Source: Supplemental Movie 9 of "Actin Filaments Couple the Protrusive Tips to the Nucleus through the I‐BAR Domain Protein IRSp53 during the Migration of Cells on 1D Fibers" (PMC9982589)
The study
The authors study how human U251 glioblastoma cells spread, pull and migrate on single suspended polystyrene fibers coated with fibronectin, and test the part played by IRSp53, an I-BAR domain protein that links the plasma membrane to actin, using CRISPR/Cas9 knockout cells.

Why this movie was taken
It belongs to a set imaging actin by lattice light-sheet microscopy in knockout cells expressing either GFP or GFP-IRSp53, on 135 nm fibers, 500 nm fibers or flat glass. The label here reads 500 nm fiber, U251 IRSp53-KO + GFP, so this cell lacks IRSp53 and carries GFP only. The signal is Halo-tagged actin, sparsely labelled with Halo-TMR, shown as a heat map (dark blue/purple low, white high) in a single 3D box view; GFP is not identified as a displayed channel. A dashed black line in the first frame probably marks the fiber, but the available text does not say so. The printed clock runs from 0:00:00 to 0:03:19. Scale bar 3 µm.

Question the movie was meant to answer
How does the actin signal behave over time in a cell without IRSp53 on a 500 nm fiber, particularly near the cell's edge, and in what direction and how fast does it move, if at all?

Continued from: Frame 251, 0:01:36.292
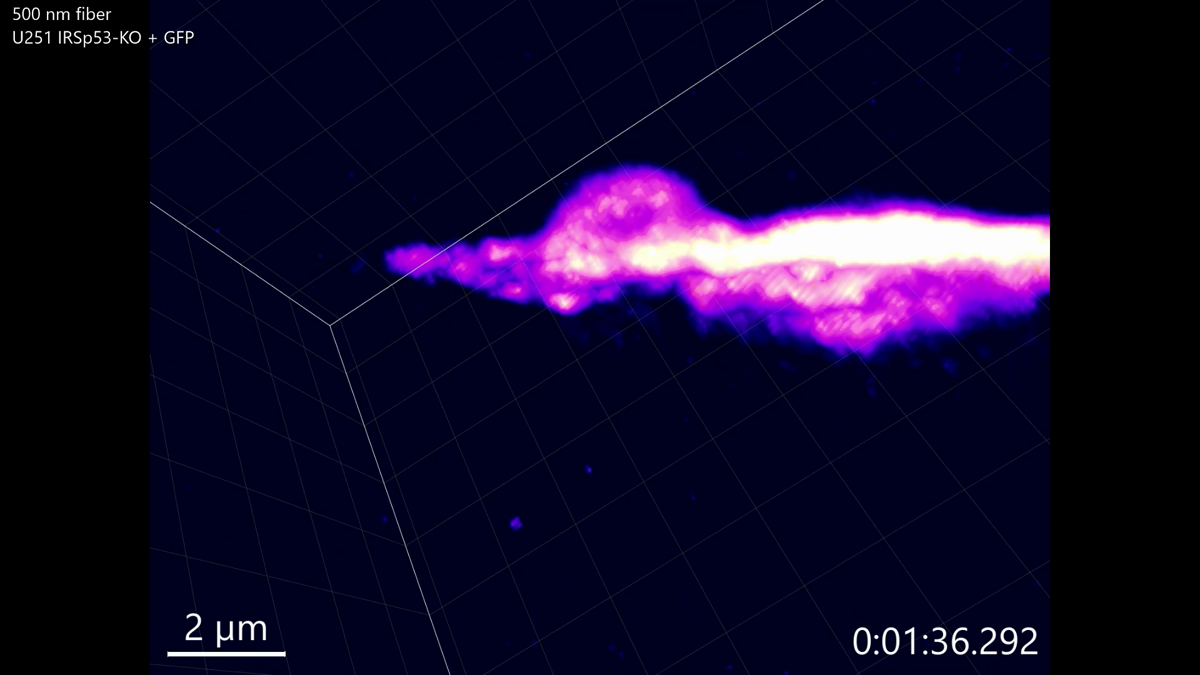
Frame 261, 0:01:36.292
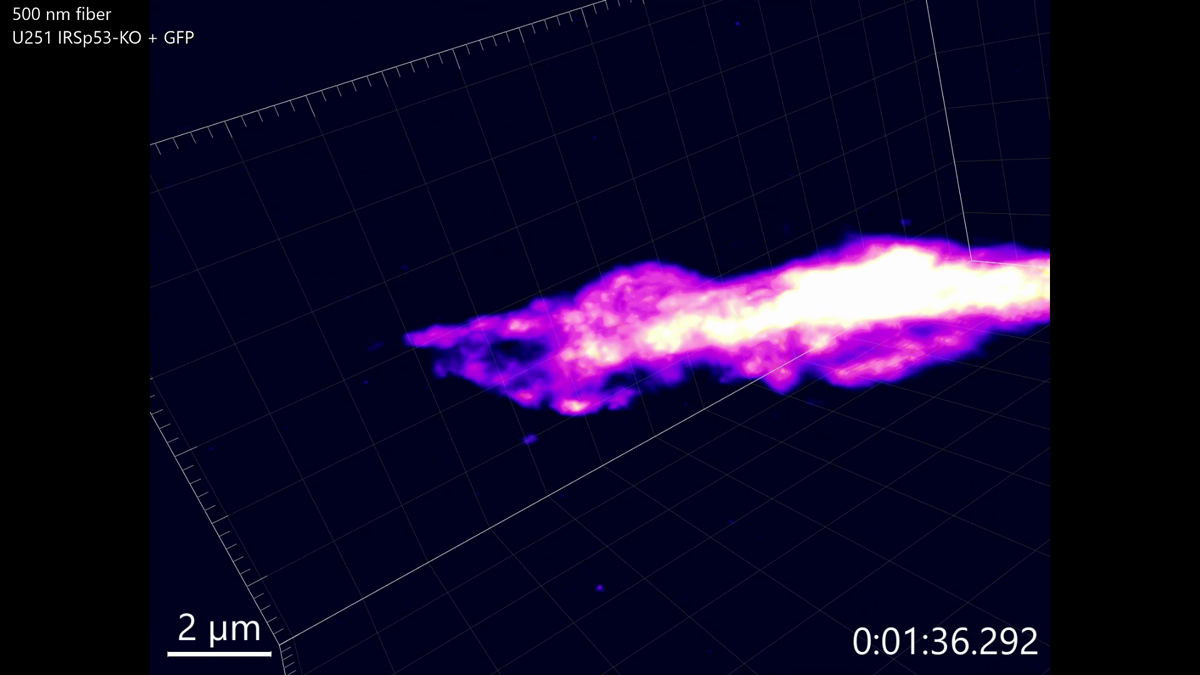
The knockout cell has no time to act here: the clock holds at 1 min 36 s while the volume turns, so the dome's flattening is not retraction. Turning alone roughly halves its profile, which shows how strongly this outline depends on viewing angle.

The angle shows that the tip is not a single tapering process. Two Halo-actin-rich strands flank a dim pocket and converge on the mottled network, with the compact patch on one strand and a smaller gap behind it. A thin sheet with actin-reinforced rims would look like this, as would a fork of two separate protrusions. Beside the swelling, a dimmer zone likewise separates a stronger outer edge from the axial band, supporting the rimmed-sheet reading. Edge actin is thus organized without IRSp53, though its flow remains untested.

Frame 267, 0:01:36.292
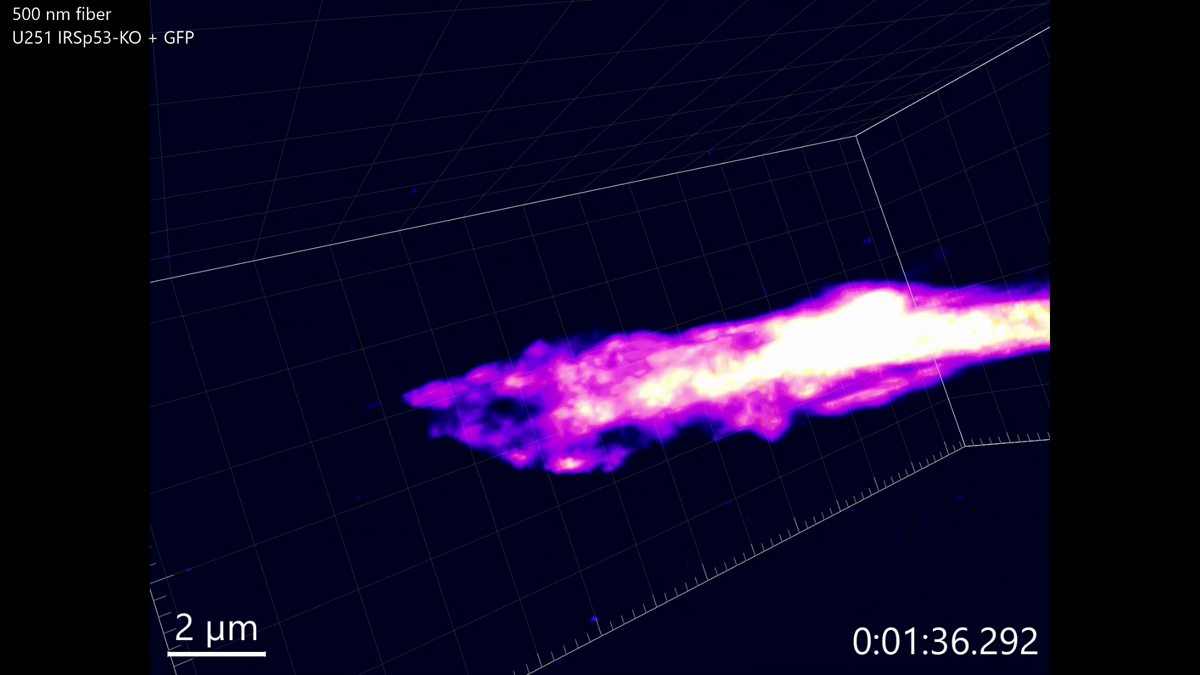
The knockout cell is again frozen at 1 min 36 s, so only the viewpoint changes: the dome's further flattening is not collapse, and nothing here tests flow.

The dome now nearly merges with the protrusion's outline, its mottled Halo-actin spread beside and partly over the axial band. No separate round, rimmed outline appears within it, so a broad fold or ruffle on one side of the fiber looks somewhat more likely than a bleb, though overlap with the band could hide a rim. Just tipward, a small knob trailed by a faint veil emerges, probably a thin sheet or fold previously hidden in line with the dome.

The forked tip, its dim pocket and the gap behind the compact patch persist from this angle, so these openings are probably real low-actin regions and the patch a local concentration. Beside the swelling, the outer edge narrows into fine strands closer to the band, as a thin sheet turning edge-on would.

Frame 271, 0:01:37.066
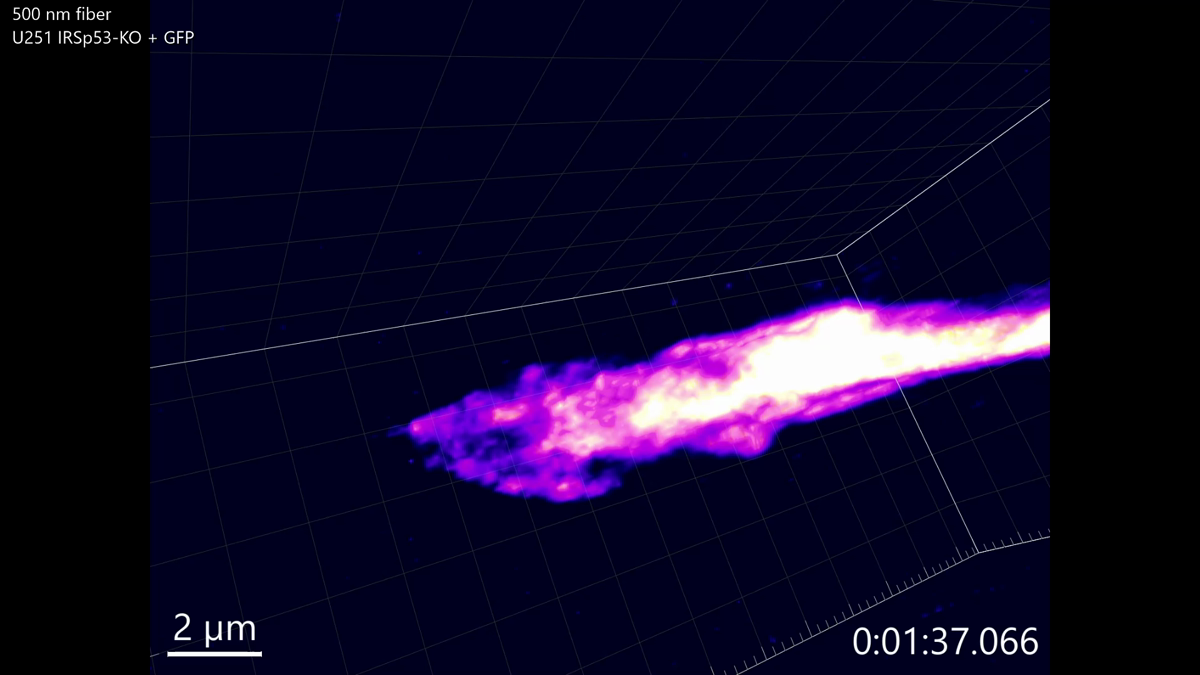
The knockout cell gains under a second here, too little to test flow: actin moving at 1 µm/min would advance only about 13 nm. The continuing turn of the volume therefore explains most of the change, including the sharp flap beside the swelling becoming a rounder lobe and the neighbouring strands closing against the axial band.

The new angle does help with the tip. Faint, lacy Halo-actin spans part of the pocket between the two strands, favouring a thin, unevenly filled sheet with stronger rims over a true fork. A faint thread leads from a small dense spot at the very end, possibly a fine filopodium or retraction fiber, but it is too weak to call new growth. Both strands keep their concentrated patches.

Correction: along the dome's flank near the swelling, a dim area now lies inside a stronger edge, so the missing rim I used against a bleb is weaker evidence; a folded sheet would look similar.

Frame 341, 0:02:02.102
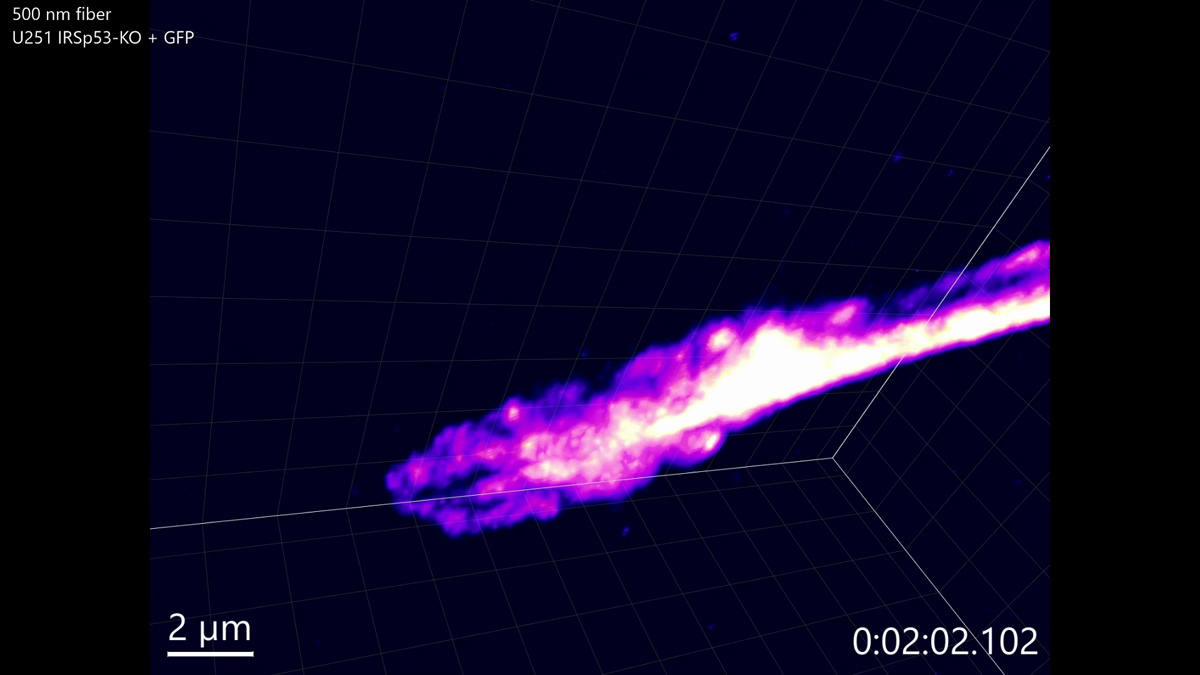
The knockout cell keeps remodelling the actin in its forked front, but shows no shared rearward stream over these 25 s, time enough for about 0.4 µm of travel at 1 µm/min. The compact patch on one strand brightens briefly near 1:44, then dims while staying roughly 3.2-3.5 µm behind the tip. A second Halo-actin patch, distinct from about 1:49, appears to shift tipward. Local filament turnover under a turning view would explain these mismatched positions; slow flow of a few tenths of a micrometre could still be hidden.

The fine thread at the tip breaks up, leaving a blunt bright end with only a faint spot about half a micrometre ahead of it, much where faint signal lay at the start. A thin process with very little or fluctuating actin would look like this, as would label sitting on the fiber; it shows no growth. The pocket narrows and the gap behind the compact patch closes, perhaps mainly through overlap as the sheet turns.

The swelling now separates into a narrower saturated axial core and a weaker, mottled flank with bright patches. The strand beside the neck also reappears, so its closure against the band was largely a viewing effect.

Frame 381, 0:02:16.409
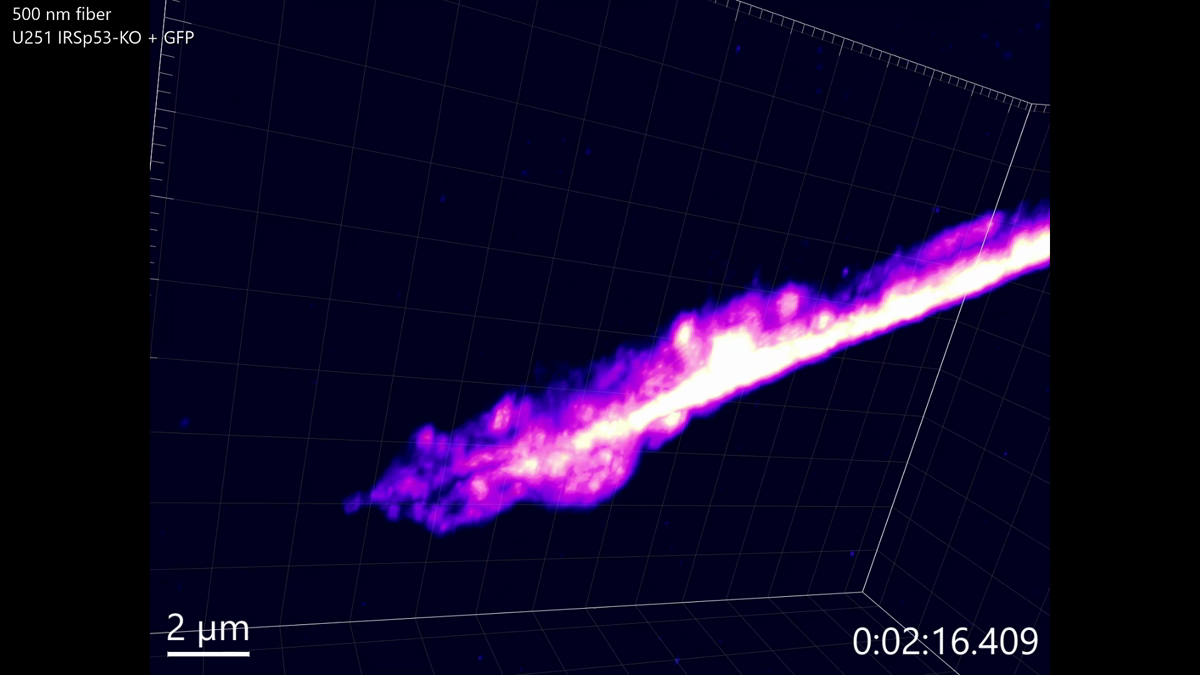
The knockout cell fills the front of its tip with more actin, without clear advance. The faint Halo-actin spot ahead of the blunt end strengthens from about 2:09 into a small knob and is joined to the tip by 2:16. The knob lies only about 0.6 µm ahead of where the tip stood at the start, close to where faint signal already lay, so brightening of an existing thin process is more likely than half a micrometre or more of new growth. A short filopodium-like process gaining filaments without IRSp53 would do this, though a thin fold turning edge-on remains possible.

Margin patches beside the swelling keep their order but draw closer by perhaps 0.3 µm. Flow could contribute, but foreshortening is as likely, and no common rearward drift emerges. The saturated core now runs farther tipward as a narrow streak, and a rounded lobe stands out on the opposite side. It lies where the dome stood at 1:36, so it is the dome swinging back toward profile.

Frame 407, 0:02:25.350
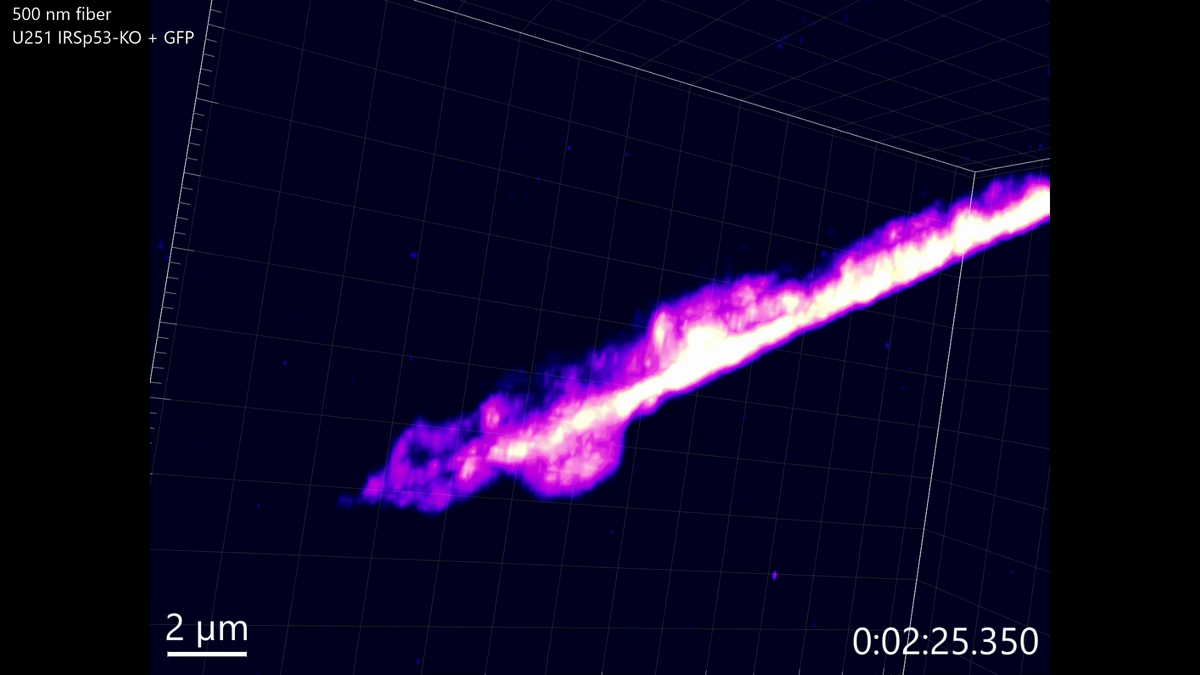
The knockout cell keeps little actin in its thin tip process. Within about 2 s the knob's Halo-actin fades to a faint, intermittent spot, while its distance to the compact patch stays near 4.3 µm. A thin process losing filaments without withdrawing would look like this, although so would a fold leaving the favourable viewing angle.

Behind it, the front resolves into an actin-rich loop around a dark pocket, clearest from about 2:22. This supports a thin sheet with a reinforced rim, and suggests the pocket's earlier narrowing was mainly overlap. The dome keeps a rounded profile opposite, neither retracting nor moving measurably along the fiber. Patches beside the swelling blur into a mottled flank, and the neck's side material closes onto the axial band, as rotation would produce.

No shared rearward drift appears, but flow at 1 µm/min would cover only about 0.15 µm here.

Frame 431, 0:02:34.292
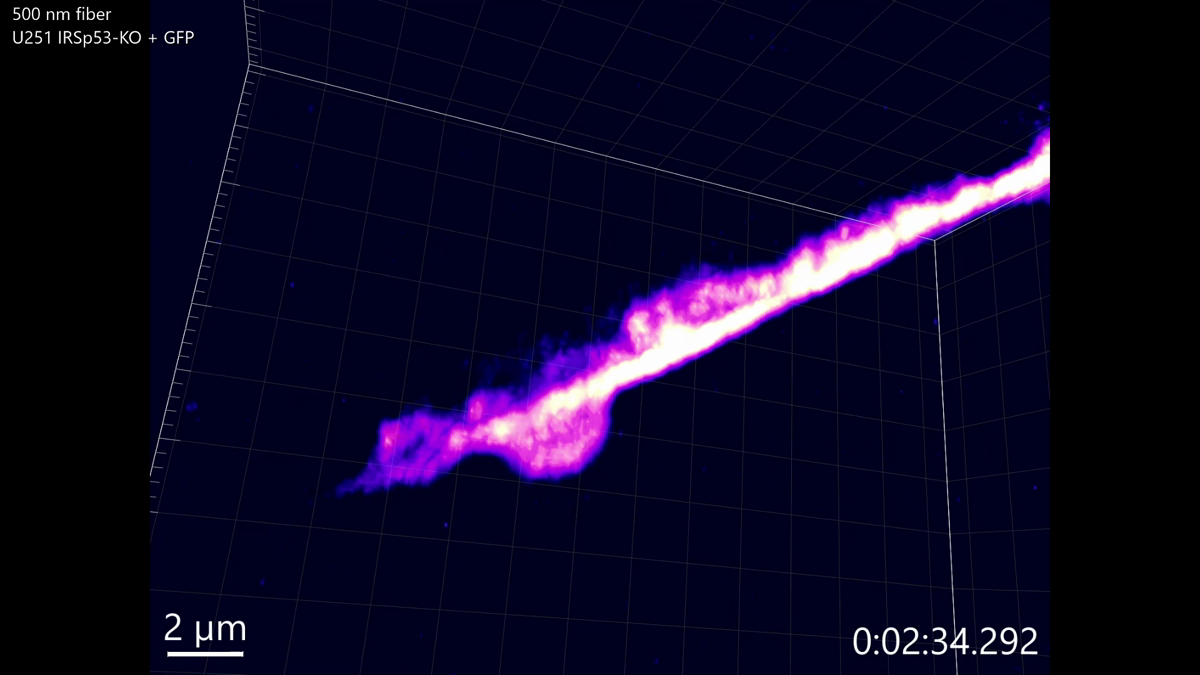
The knockout cell keeps its thin process at the tip. The faint, intermittent Halo-actin spot is joined to the front by a continuous, tapering strand at 2:34, while its reach to the compact patch stays near 4.2-4.3 µm. A filopodium-like extension with sparse or fluctuating actin would look like this, as would a retraction fiber or the edge of a fold; it is not lengthening measurably.

The loop behind it persists, although its dark pocket narrows to a slit and a patch strengthens at one corner, through local turnover or the sheet turning. The dome stays about 5.5-6 µm behind the end of the process, so its more distinct waist probably reflects viewing angle. The mottled flanks of the swelling and neck also narrow together, as rotation would produce. No rearward drift shows, but 1 µm/min would give only 0.15 µm.

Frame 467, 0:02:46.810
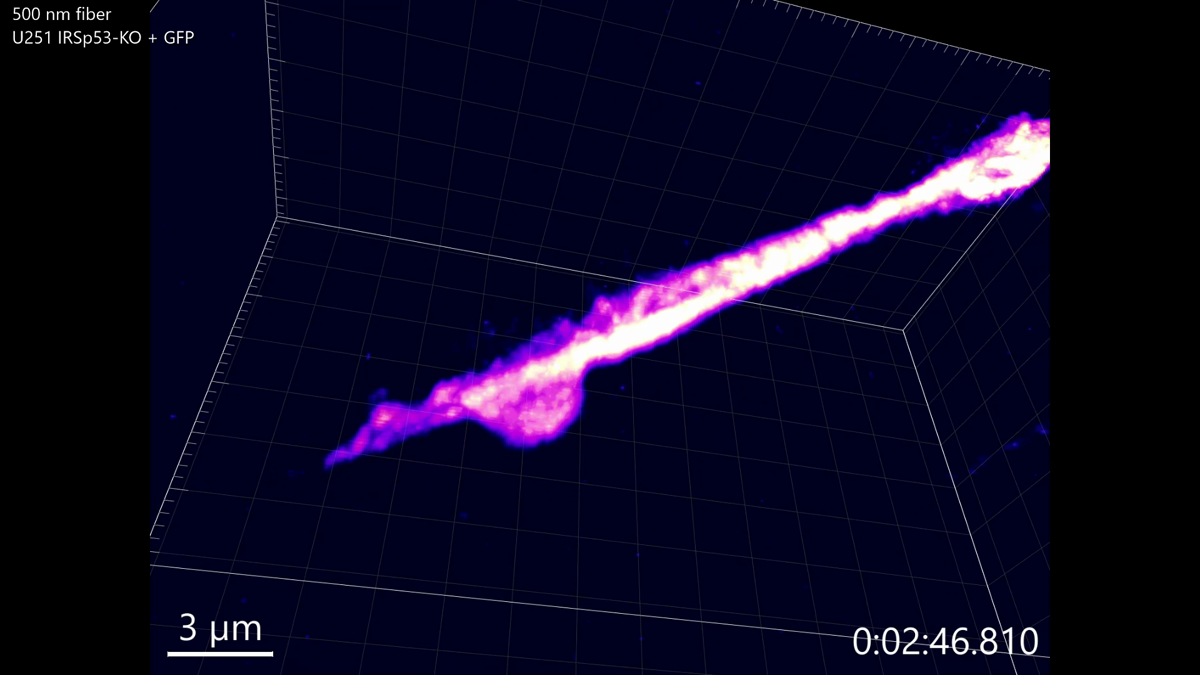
The knockout cell holds its front nearly in place while the actin within it flickers. The thin process at the tip persists for another 12 s, and its Halo-actin becomes stronger and more continuous without measurable lengthening. That fits a small filopodium-like extension refilling with filaments, or a fold seen more edge-on. The loop behind it steadily collapses into a slim, patchy strand as the volume turns, so its pocket is probably hidden by overlap rather than filled by new assembly.

The dome remains about 6 µm behind the tip, and the front corner of the mottled flank about 9 µm behind it. A bright spot near that corner fades within about 2 s, too briefly to track.

The dome has kept roughly this spacing for nearly two minutes, when 1 µm/min would have carried it almost 2 µm rearward. It is therefore not riding such a flow as a fixed lump, though actin could still move through a standing ruffle or bleb unseen.

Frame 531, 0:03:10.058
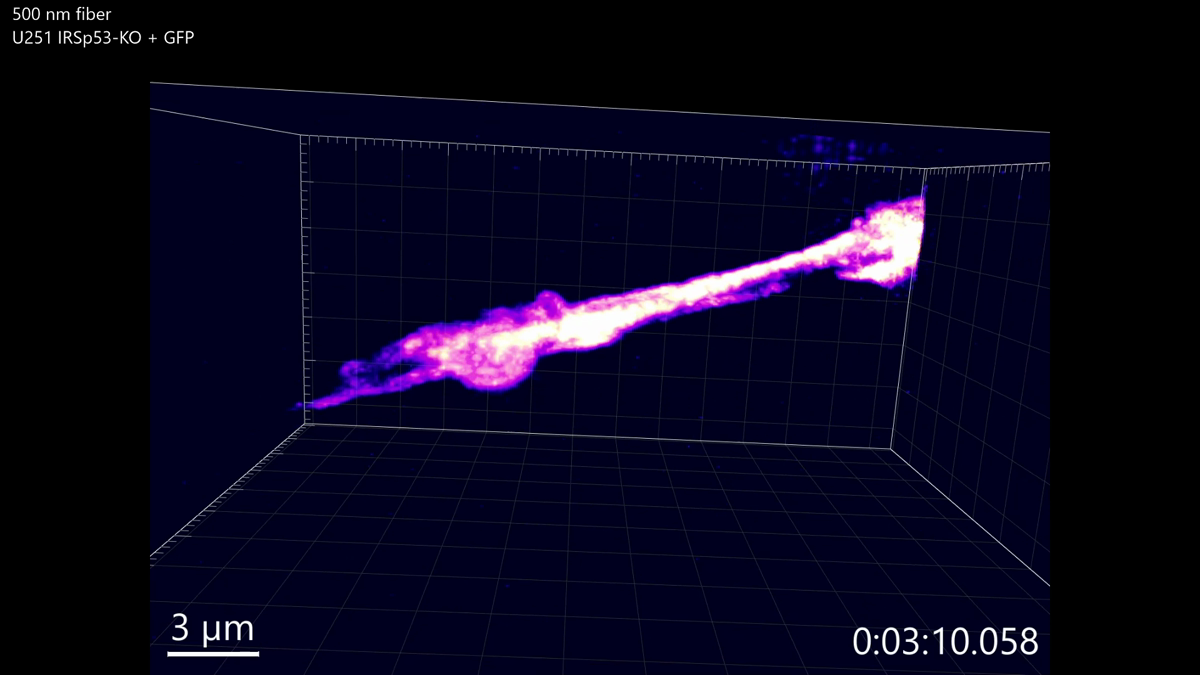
The knockout cell still holds its front in place while actin reorganizes locally. As the volume turns, the slim strand behind the tip reopens into two Halo-actin strands around a dark pocket, confirming that the pocket had been hidden by overlap. The thin tip process now reads as a continuation of the longer, smoother strand, so one bundled rim probably extends into it. Its end breaks into a separate spot near 3:04 and rejoins by 3:10, more like fluctuating filament content than growth or retraction.

At the front corner of the swelling's mottled flank, a knob becomes a rounded bulge about 1 µm wide with a dimmer center, mostly between 2:54 and 3:01, and then persists. A small bleb or curling ruffle would fit, but so would a fold turning into profile.

This corner stays about 9 µm behind the tip and the dome 6-6.5 µm, so neither moves measurably rearward. Flow at 1 µm/min would give only 0.4 µm, within the error of this changing view.

